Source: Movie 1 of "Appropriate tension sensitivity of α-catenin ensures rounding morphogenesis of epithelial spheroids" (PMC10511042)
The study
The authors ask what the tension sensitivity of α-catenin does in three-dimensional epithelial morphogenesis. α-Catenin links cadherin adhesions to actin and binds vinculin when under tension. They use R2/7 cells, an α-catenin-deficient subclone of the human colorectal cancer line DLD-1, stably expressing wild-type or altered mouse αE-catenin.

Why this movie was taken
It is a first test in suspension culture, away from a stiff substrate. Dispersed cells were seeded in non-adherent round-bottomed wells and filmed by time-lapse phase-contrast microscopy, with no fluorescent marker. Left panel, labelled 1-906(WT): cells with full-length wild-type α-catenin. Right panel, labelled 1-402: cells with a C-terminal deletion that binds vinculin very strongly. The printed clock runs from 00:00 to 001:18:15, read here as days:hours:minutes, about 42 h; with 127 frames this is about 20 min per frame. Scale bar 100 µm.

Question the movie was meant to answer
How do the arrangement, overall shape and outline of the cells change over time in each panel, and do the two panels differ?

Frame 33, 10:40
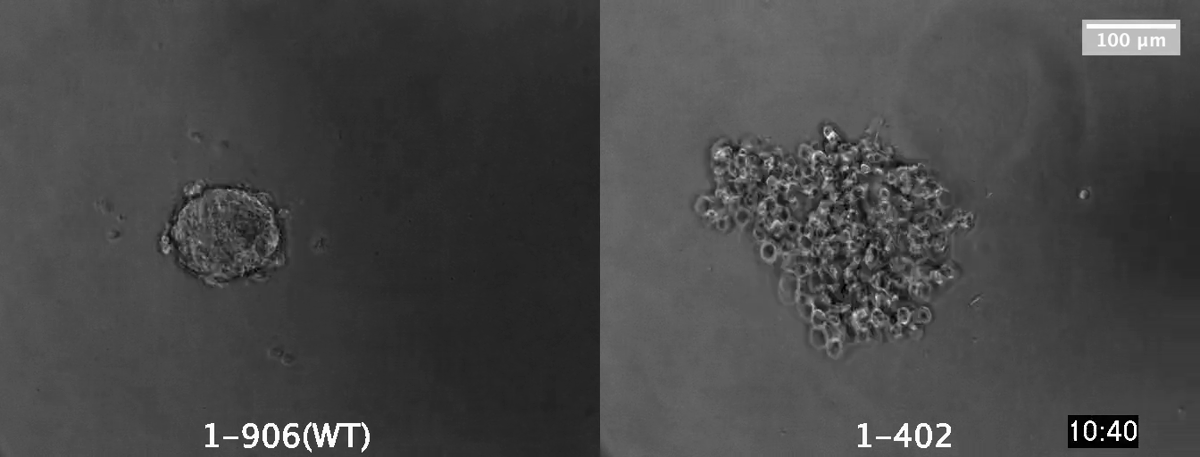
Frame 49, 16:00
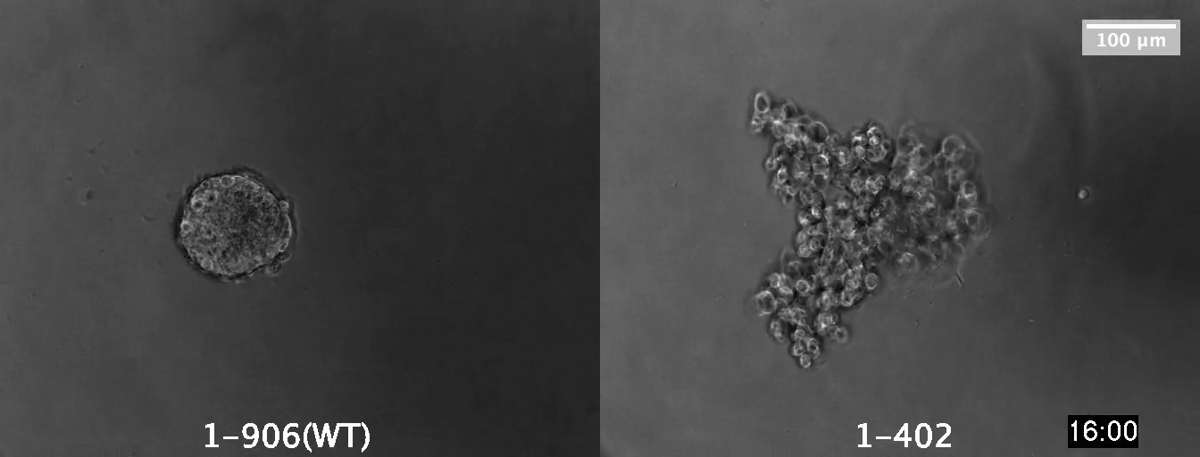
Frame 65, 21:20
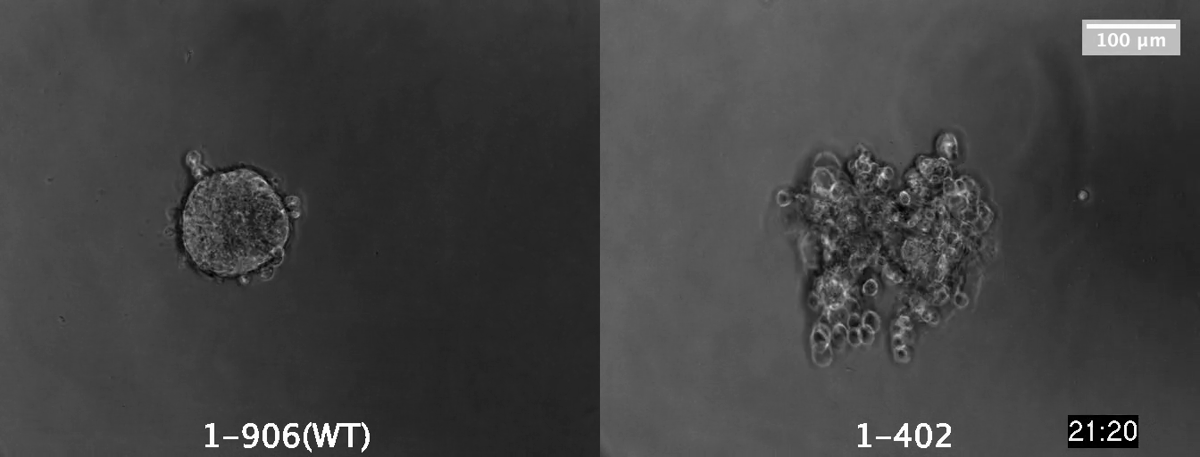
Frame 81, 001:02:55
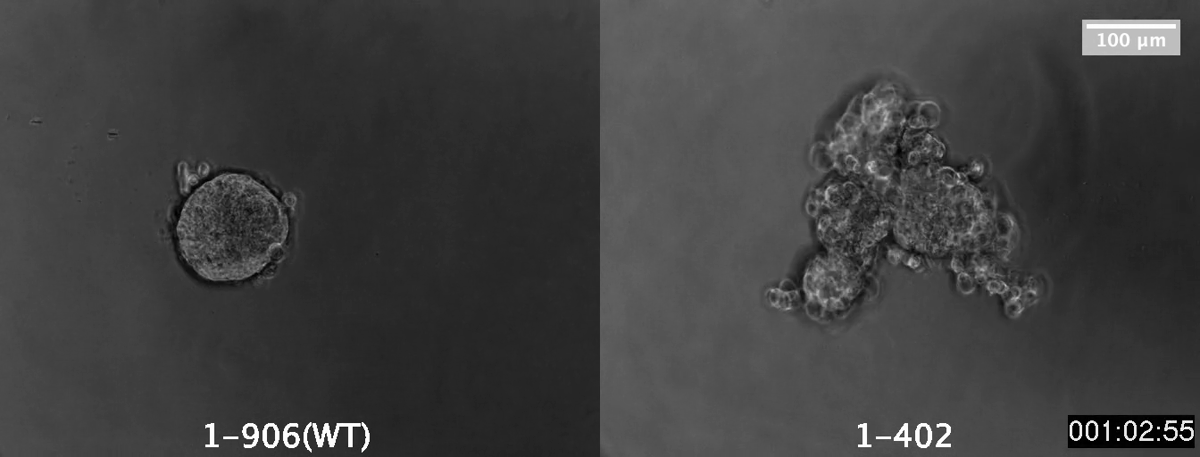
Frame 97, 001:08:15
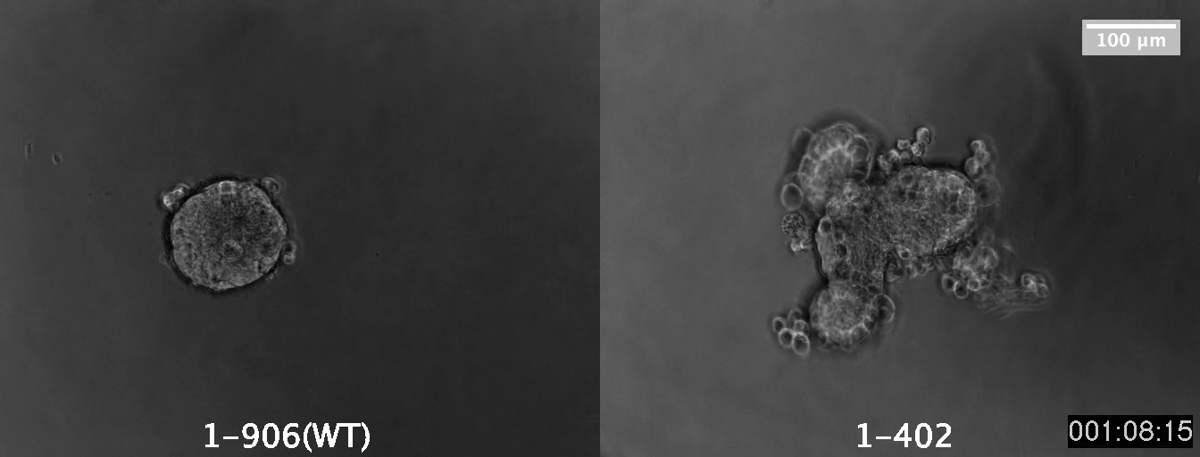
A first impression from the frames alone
The 1-402 cells compact after a long delay, beginning in several places within a few hours. Seen: the cells stay individually round for about 18 h. Blurred knots then appear in more than one lobe from about 18:40, and by 001:02:55 there are several smooth, finely textured lobes. WT cells reach a similar texture by about 10:40 without this pause. Inference: purely weak adhesion would predict slow, steady tightening, whereas this looks more like a delayed transition. Cells may need to accumulate a component, establish polarity or reach a local packing threshold. Gradual compaction that becomes visible only once borders blur is the main alternative.

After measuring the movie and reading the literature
Mutant cluster smooths late, but gradually
In one filmed well, a cluster of colon cancer cells with a shortened α-catenin turned smooth many hours later than a normal cluster, and most measurements show a slow change from about 6 to 20 hours instead of a long pause and a sudden switch.

The cause was not tested: no junction marker, 3D contact measure or replicate round well covers these hours. What can be tested is whether one 1-402 cluster waited about 18 h and then switched.

The late smoothing is seen. Round cells are resolvable until about frame 56, knots are clear at frames 57-65 and smooth lobes are present by 77-81. The one wild-type cluster is smooth by frames 31-33.

A sharp switch is mostly not supported. A texture classifier trained only on wild type rises from 10% to 90% compact at 3-10 h in wild type and at 5.3-18.3 h in 1-402. Blurred, piled cells could mimic compaction, so I repeated it on patches at least as sharp as typical late ones. The compact fraction still climbs steadily, from 0.07 at 4-6 h to 0.43 at 10-12 h and 0.86 at 18-20 h. Projected area falls in a straight line from 4 to 23 h, and sectors of the mass reach half-compaction several hours apart.

Some results went the other way. Step-shaped curves fit the classifier output better than a line; with a classifier trained on 1-402 the step is centred near 15 h, though its labels force some delay. A stricter focus filter, keeping only 5-15% of patches, puts most of that classifier's rise at 16-20 h. A true late transition therefore keeps about 20%.

Other movies give no common onset. Three of three 1-402 V wells smooth piecemeal and incompletely to 48 h, by eye. In Movie 2, which lacks 1-402, only one of seven mutants, M319G/L378P, is clearly slower than wild type by classifier; L378P and M319G are not. I therefore make no claim for hypersensitive mutants as a group.

Simple contributors remain. The 1-402 mass started larger. Its protein band is faint in Fig. S2C and absent from the quantified panel, although R548E is also faint and compacts early.

The source paper already prints the main fact: Fig. 1C is granular at 12 h and lobed at 24 h, and Fig. 3B reports a less clear onset and lower slope in V wells. It offers low junction plasticity and failed fusion, tested with L378P. Smyrek and colleagues show the move from aggregation to compaction at 12-29.5 h in three other lines. What is left is texture timing in a single well.

By eye, Fig. 1C wild-type stills are labelled about 3 h later than matching movie frames, so the lag carries that uncertainty.

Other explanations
1. A true delayed transition (component, polarity or packing threshold), about 20%. For: smooth knots in several lobes within hours; step-like fits and strict focus filter. Against: area and moderate focus control change earlier; 3 of 3 V wells show no sharp onset.
2. Low α-catenin level, untested contributor, about 35%, not exclusive. Fig. S2C shows a faint 1-402 band by FLAG blot compared with WT, from a cut strip at another size, and 1-402 is not in the quantified panel S2B. Against: R548E is also faint but compacts early in Movie 2; 1-402 reaches junctions in 2D (Fig. S1).
3. Cell number or starting spread, contributor, about 40%. The 1-402 mass starts larger (97,300 against 74,800 px) and ends about 2.8 times larger in projection. Against: M319G/L378P is slow without a larger start than WT.
4. Piling, folding and defocus, contributor to early texture, about 40%. Lobes leave focus at frames 49-60. Against as sole cause: change persists under the moderate focus control and lobes stay smooth.
5. Panel clock: Fig. 1C WT stills at 3, 6, 9, 12 h resemble movie frames at 0, 3, 6, 9 h, while 1-402 stills match (by eye). This could shorten the lag by about 3 h, not remove it.

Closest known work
PMC10511042 (source, opened) is nearest: same movie, smooth lobes between 12 and 24 h in Fig. 1C, slower rounding in Fig. 3B. Left as new here: only the texture timing in one well.
PMC6361217 (Smyrek 2018, passages opened): aggregation then compaction by shrinkage rate; the aggregation phase ends at about 12 h (4T1), 18.5 h (HC11), 29.5 h (T47D). Same: timing depends on cell line and can be late. Differs: mammary lines, area only, no α-catenin mutants.
PMC4231087 (passages opened): R2/7 with wild-type α-catenin, apical-out in hanging drops at 1.5-2 days; no compaction timing.
PMC7370299 (search abstract only): ovarian cells aggregate by 8 h, contract over 24 h.
PMC2148175: not in the open collection, unread.

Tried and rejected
Ring detector: failed its positive control, as WT ring density did not fall on compaction; its step at 15.7 h is reported, not used. Absolute contrast threshold: uninformative. Principal components: unstable fits, no clean loose/compact axis. Strict focus filter: kept 5-15% of 1-402 patches at 8-18 h, noisy (0.41, 0.35, 0.12, 0.63 at 8, 10, 12, 14 h, WT-trained) and partly against me; replaced by a threshold set on late patches. Movie 5 texture not measured: low magnification and well reflections. Searches in checks found no paper timing 1-402 compaction.

